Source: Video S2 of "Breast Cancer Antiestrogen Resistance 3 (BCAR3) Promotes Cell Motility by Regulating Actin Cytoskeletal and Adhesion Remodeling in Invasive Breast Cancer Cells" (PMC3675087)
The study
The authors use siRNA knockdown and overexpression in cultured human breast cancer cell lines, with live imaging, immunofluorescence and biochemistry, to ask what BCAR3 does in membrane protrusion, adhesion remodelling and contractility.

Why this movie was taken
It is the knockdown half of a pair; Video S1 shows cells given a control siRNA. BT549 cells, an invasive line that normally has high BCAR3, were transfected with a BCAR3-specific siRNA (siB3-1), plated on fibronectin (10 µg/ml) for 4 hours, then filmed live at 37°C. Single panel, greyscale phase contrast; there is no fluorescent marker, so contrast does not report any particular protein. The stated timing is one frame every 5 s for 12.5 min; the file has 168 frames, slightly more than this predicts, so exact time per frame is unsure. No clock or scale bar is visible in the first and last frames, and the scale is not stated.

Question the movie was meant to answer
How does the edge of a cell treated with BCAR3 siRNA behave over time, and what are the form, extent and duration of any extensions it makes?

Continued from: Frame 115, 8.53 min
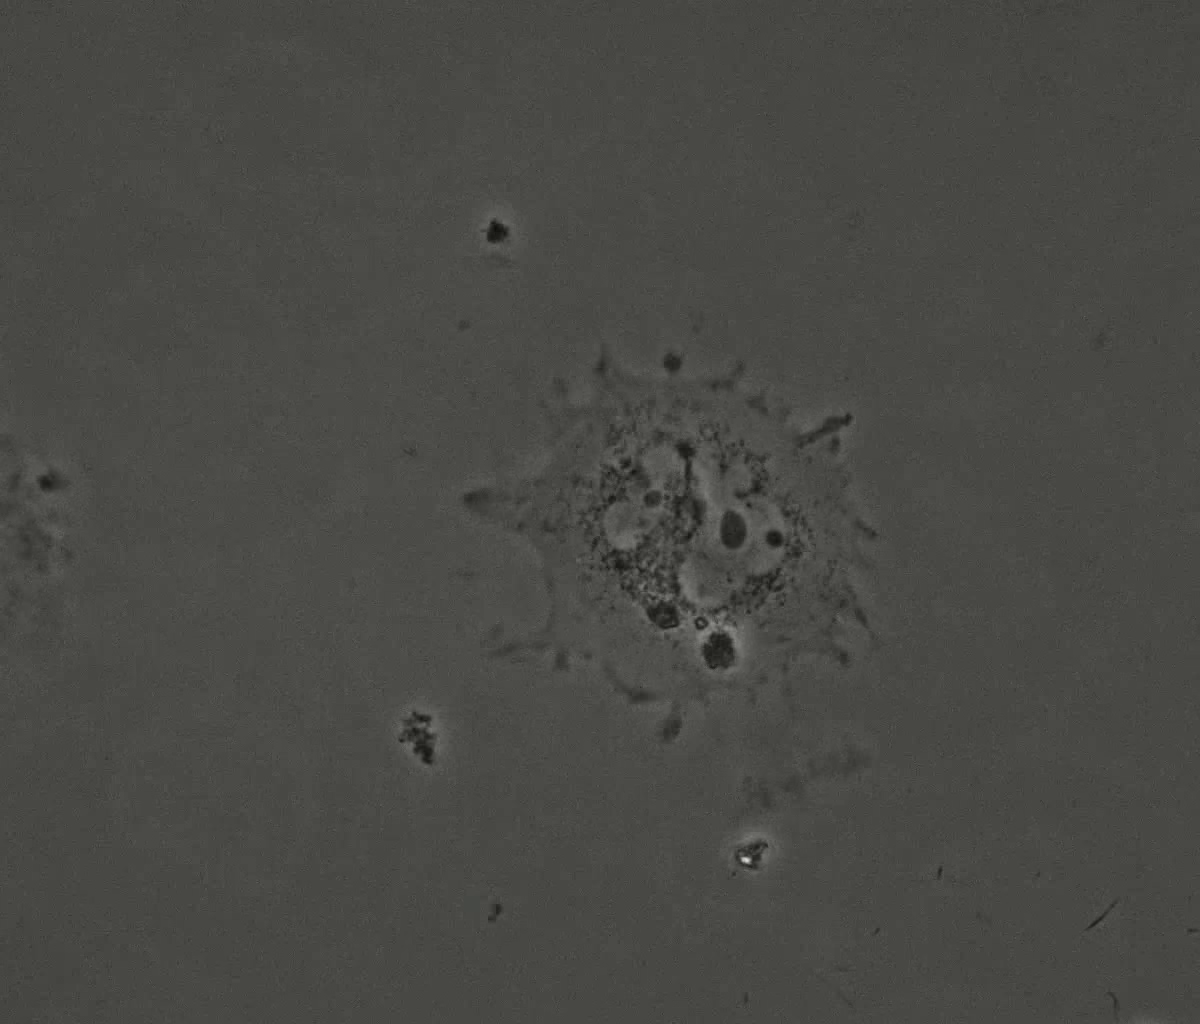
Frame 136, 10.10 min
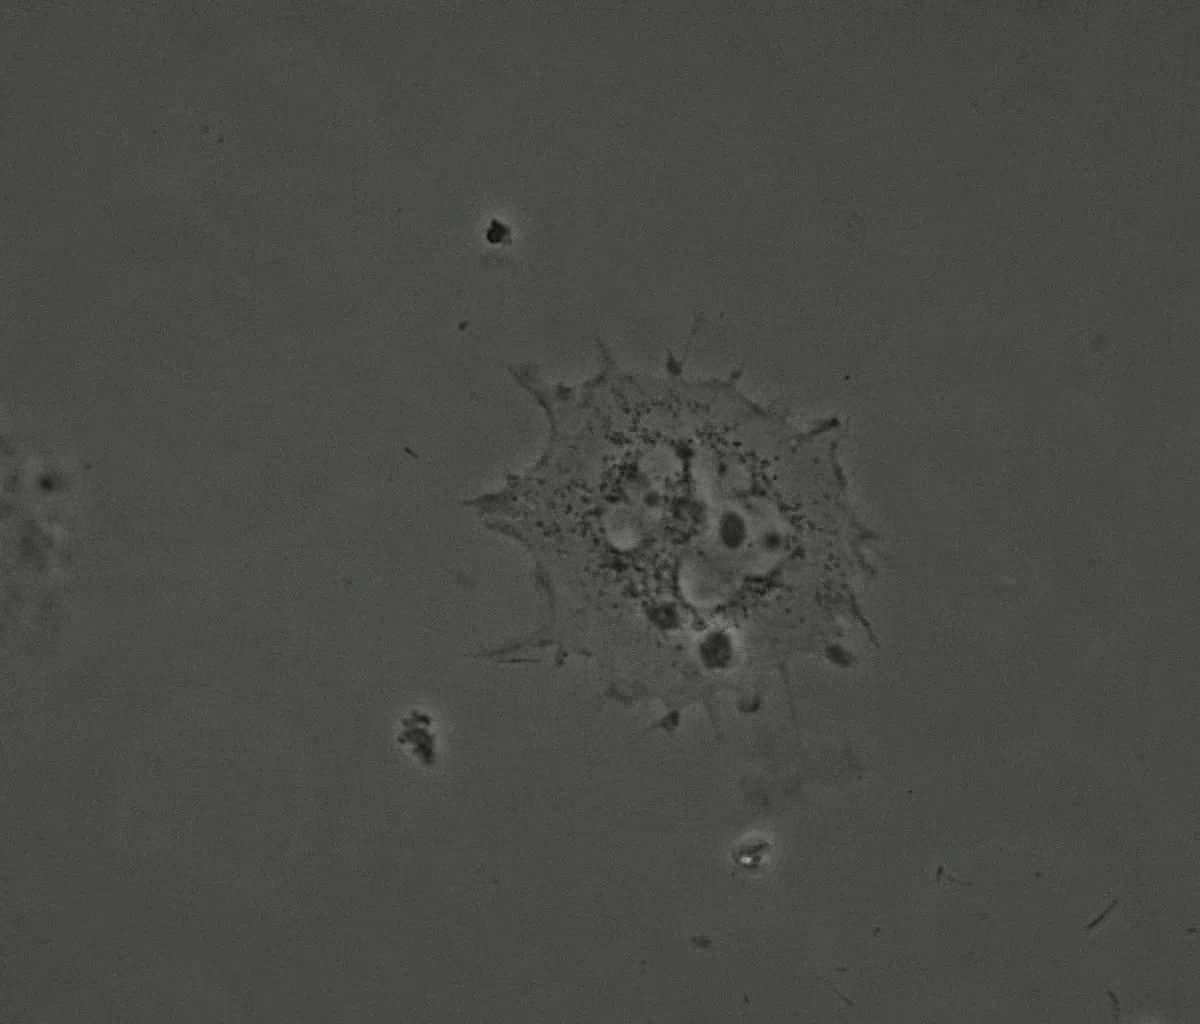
The cell is dividing its edge into narrow points while the stretches between them hold. Above the first flank process, a dark ruffle rises from its side at about 8.7 min and slides back toward the cell. By about 9.7 min it has shrunk to a small tooth on the margin, still there at the end. That is probably retrograde actin flow carrying an unanchored fold back until it flattens. A second dark fold appears along the process's lower side by about 9.5 min. The process keeps its reach, but its blunt end splits into several tapered points.

At the corner above it, small knobs give way to a ragged, outward-reaching extension. A deep arc forms between the two because the corner moves out while the edge behind it stays almost fixed. Tension between adhesions may hold that curve, but strong inward pull is not seen.

On the lower margin, the ruffle beside the clubbed rod fades and a small hooked lobe thickens further along. The far upper rod shortens slightly.

Focus moved toward the substrate early on, so the granules' apparent spread and the hair-thin fibers are not necessarily new. The second flank process is resolved again as one continuous taper, separate from the fixed streak beside it, and it has kept its reach.

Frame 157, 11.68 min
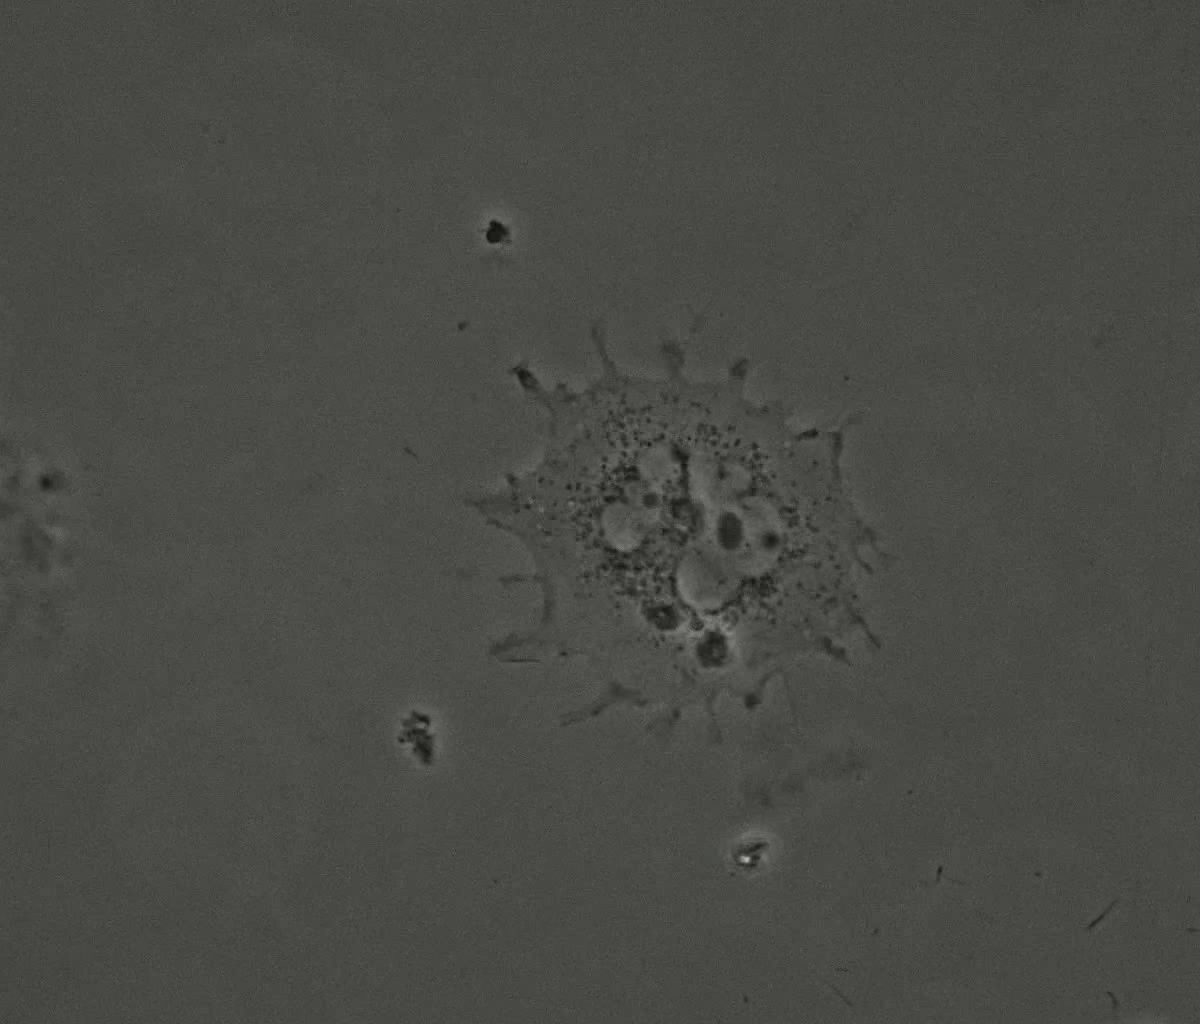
The cell is still replacing old extensions with new narrow ones, and it has not formed a broad lamella. Where the lower margin meets the flank, a low thickening sends out a faint trace by about 10.9 min. Over the next 45 s this fills into a slanting, ragged process, so the cell can still drive outgrowth quickly, probably by actin polymerisation. A short spike also appears between the two flank processes by about 11.2 min, and the top projections lengthen and swell at their tips.

Elsewhere the cell loses extension. The second flank process shortens while its base thickens into a wedge, and the far upper rod slips inward. The clubbed lower rod pales, and the rounded lobe at the opposite lower corner flattens to a jagged streak. The ragged corner above the first process condenses into a dark-tipped stalk, possibly a fold bundling under tension.

The first process keeps its reach, so short lifetimes are not universal: some points are probably well anchored. The granular centre has not advanced.

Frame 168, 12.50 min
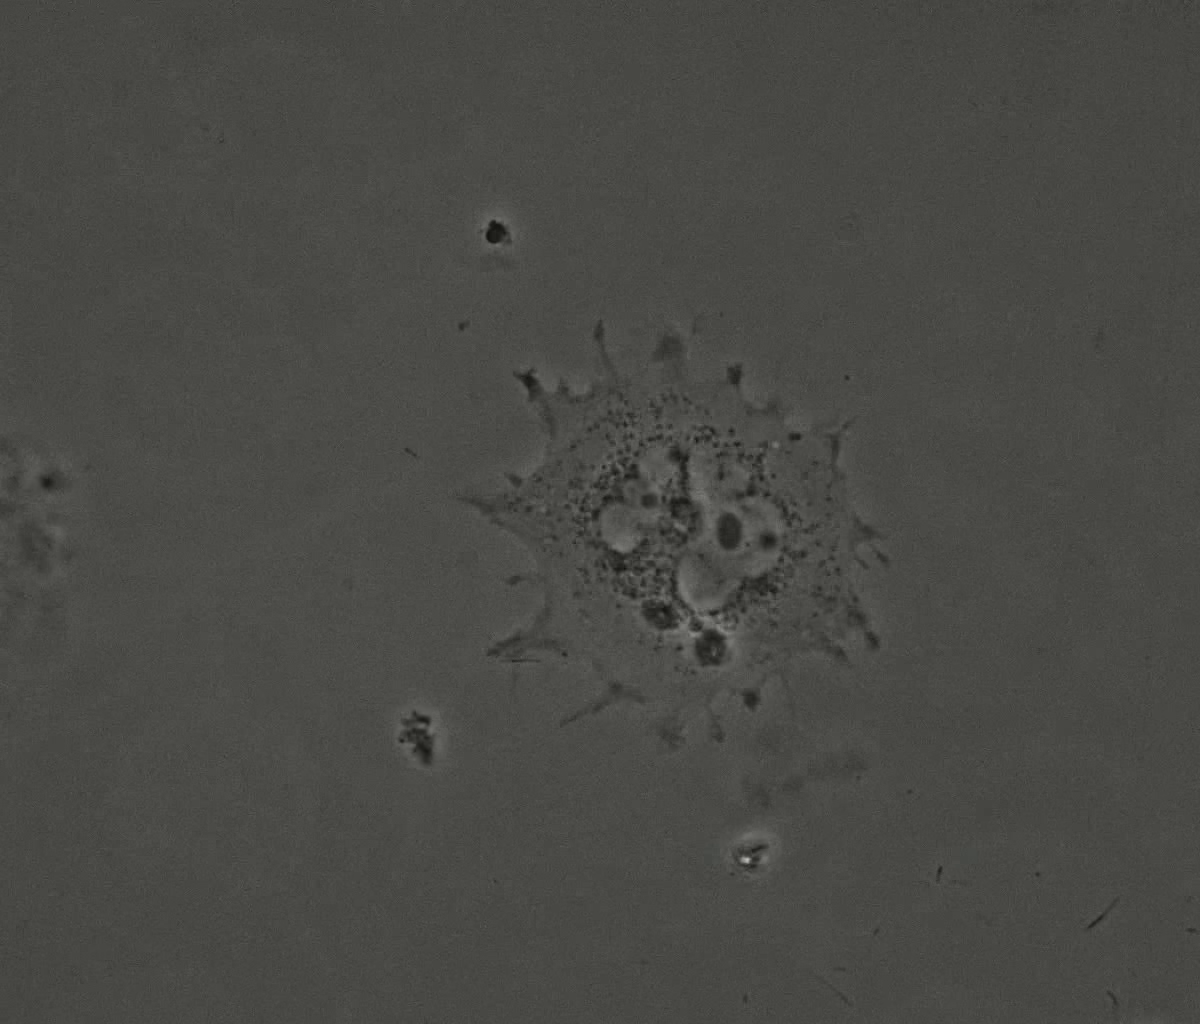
The cell ends the film still remodelling its narrow extensions, with no broad lamella. The first flank process resolves its several points into one tapered tip that gains a little ground, so this site still combines hold with some push. The short spike below it shrinks within about a minute to a faint, isolated-looking remnant, probably because it never anchored firmly. The far upper rod also shortens to a dark dot.

Several other extensions thicken at their ends: one top projection gains a swollen tip, its neighbour broadens into a pale lobe, and two small lower projections become clubbed. Actin-driven ruffling at the tips could do this, though membrane bunching during partial retraction would look similar.

The arcs between points and the granular centre remain nearly fixed. Across the film, sheets lasted a minute or two while some narrow points persisted, without net migration. Only comparison with the control can tie this pattern to BCAR3 loss.

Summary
A cell on fibronectin extends its edge when actin pushes the membrane and integrin adhesions hold it against myosin pull and rearward actin flow. This BT549 cell kept starting extensions but built no broad, lasting lamella. At 0 min it was spread, with dark patches at its corners and one narrow flank process. Between about 1.2 and 3 min a lobe on the lower margin spread as a thin sheet, then collapsed into a dark ruffle that dissolved by about 5.4 min. From about 4 min a slim rod stood beside it, and a wedge on the flank drew out into a second long process by 5.4 min. By 7 min spikes and streaks projected from many points. Inward arcs lay between them, the first visible by 5.4 min and others clear by 8.5–10 min. The corners moved outward while the edge between them held, so the arcs need not mean strong retraction; focus also changed. New narrow processes still grew at 11–12 min, and several tips swelled. The first flank process lost about a quarter to a third of its reach between about 1.5 and 5.4 min and later won back roughly half of that. The cell did not migrate.

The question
The movie answers it partly. This cell's extensions were mostly narrow spikes and processes, with small ruffling lobes. They were short compared with the cell: the two flank processes were longest, each reaching roughly a quarter to a third of the cell's width beyond the margin, and most others reached far less. Sheet-like lobes lasted a minute or two, as the collapsed lobe at 3.14 min shows. The lower rod lasted about 7 min, and the first flank process spans 0.00 to 12.50 min. The frames at 6.96, 10.10 and 12.50 min show the spiky pattern best. The control cell in Video S1 behaves differently. It spreads broad, thin sheets at several places, and one that starts near mid-film keeps advancing to the end without folding back. That fits other work in which BCAR3 supports Cas phosphorylation and lamellipodia dynamics [PMC8266394], and Cas phosphorylation activates Rac and lamellipodia [PMC2553404]. The control also has spikes and arcs, so the clearest difference is the lasting sheets, not the spikes. With one cell per condition, no scale and no knockdown measurement here, the pair suggests but cannot show that BCAR3 loss caused this behaviour.

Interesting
1. Two dark rounded bodies near the lower margin shift toward the cell centre between 0.00 and 12.50 min, the larger by about 5% of the cell's width, while nearby debris barely moves. One pale central compartment shifts about half as far, toward the lower margin. Rearward actin flow could be carrying surface particles, or motors could be rearranging internal bodies. The shift is fairly certain, but its cause is not. Labelled actin, surface beads and a myosin inhibitor would separate these.

2. Several narrow extensions end in swollen tips by 12.50 min, especially along the top and bottom. Tips may ruffle while anchored, or membrane may bunch as they retract. Confidence is moderate, because focus affects tip contrast. Imaging labelled actin, membrane and paxillin together would tell.

3. The centre holds several pale rounded compartments, some with dark bodies that resemble nucleoli, whereas the control cell has one large nucleus. The cell may be multinucleate, as giant cells in breast cancer lines can be [PMC5923373], or some compartments may be vacuoles. Confidence is low. A DNA stain would decide, and comparing cells by nuclear number would show whether this affects edge behaviour.

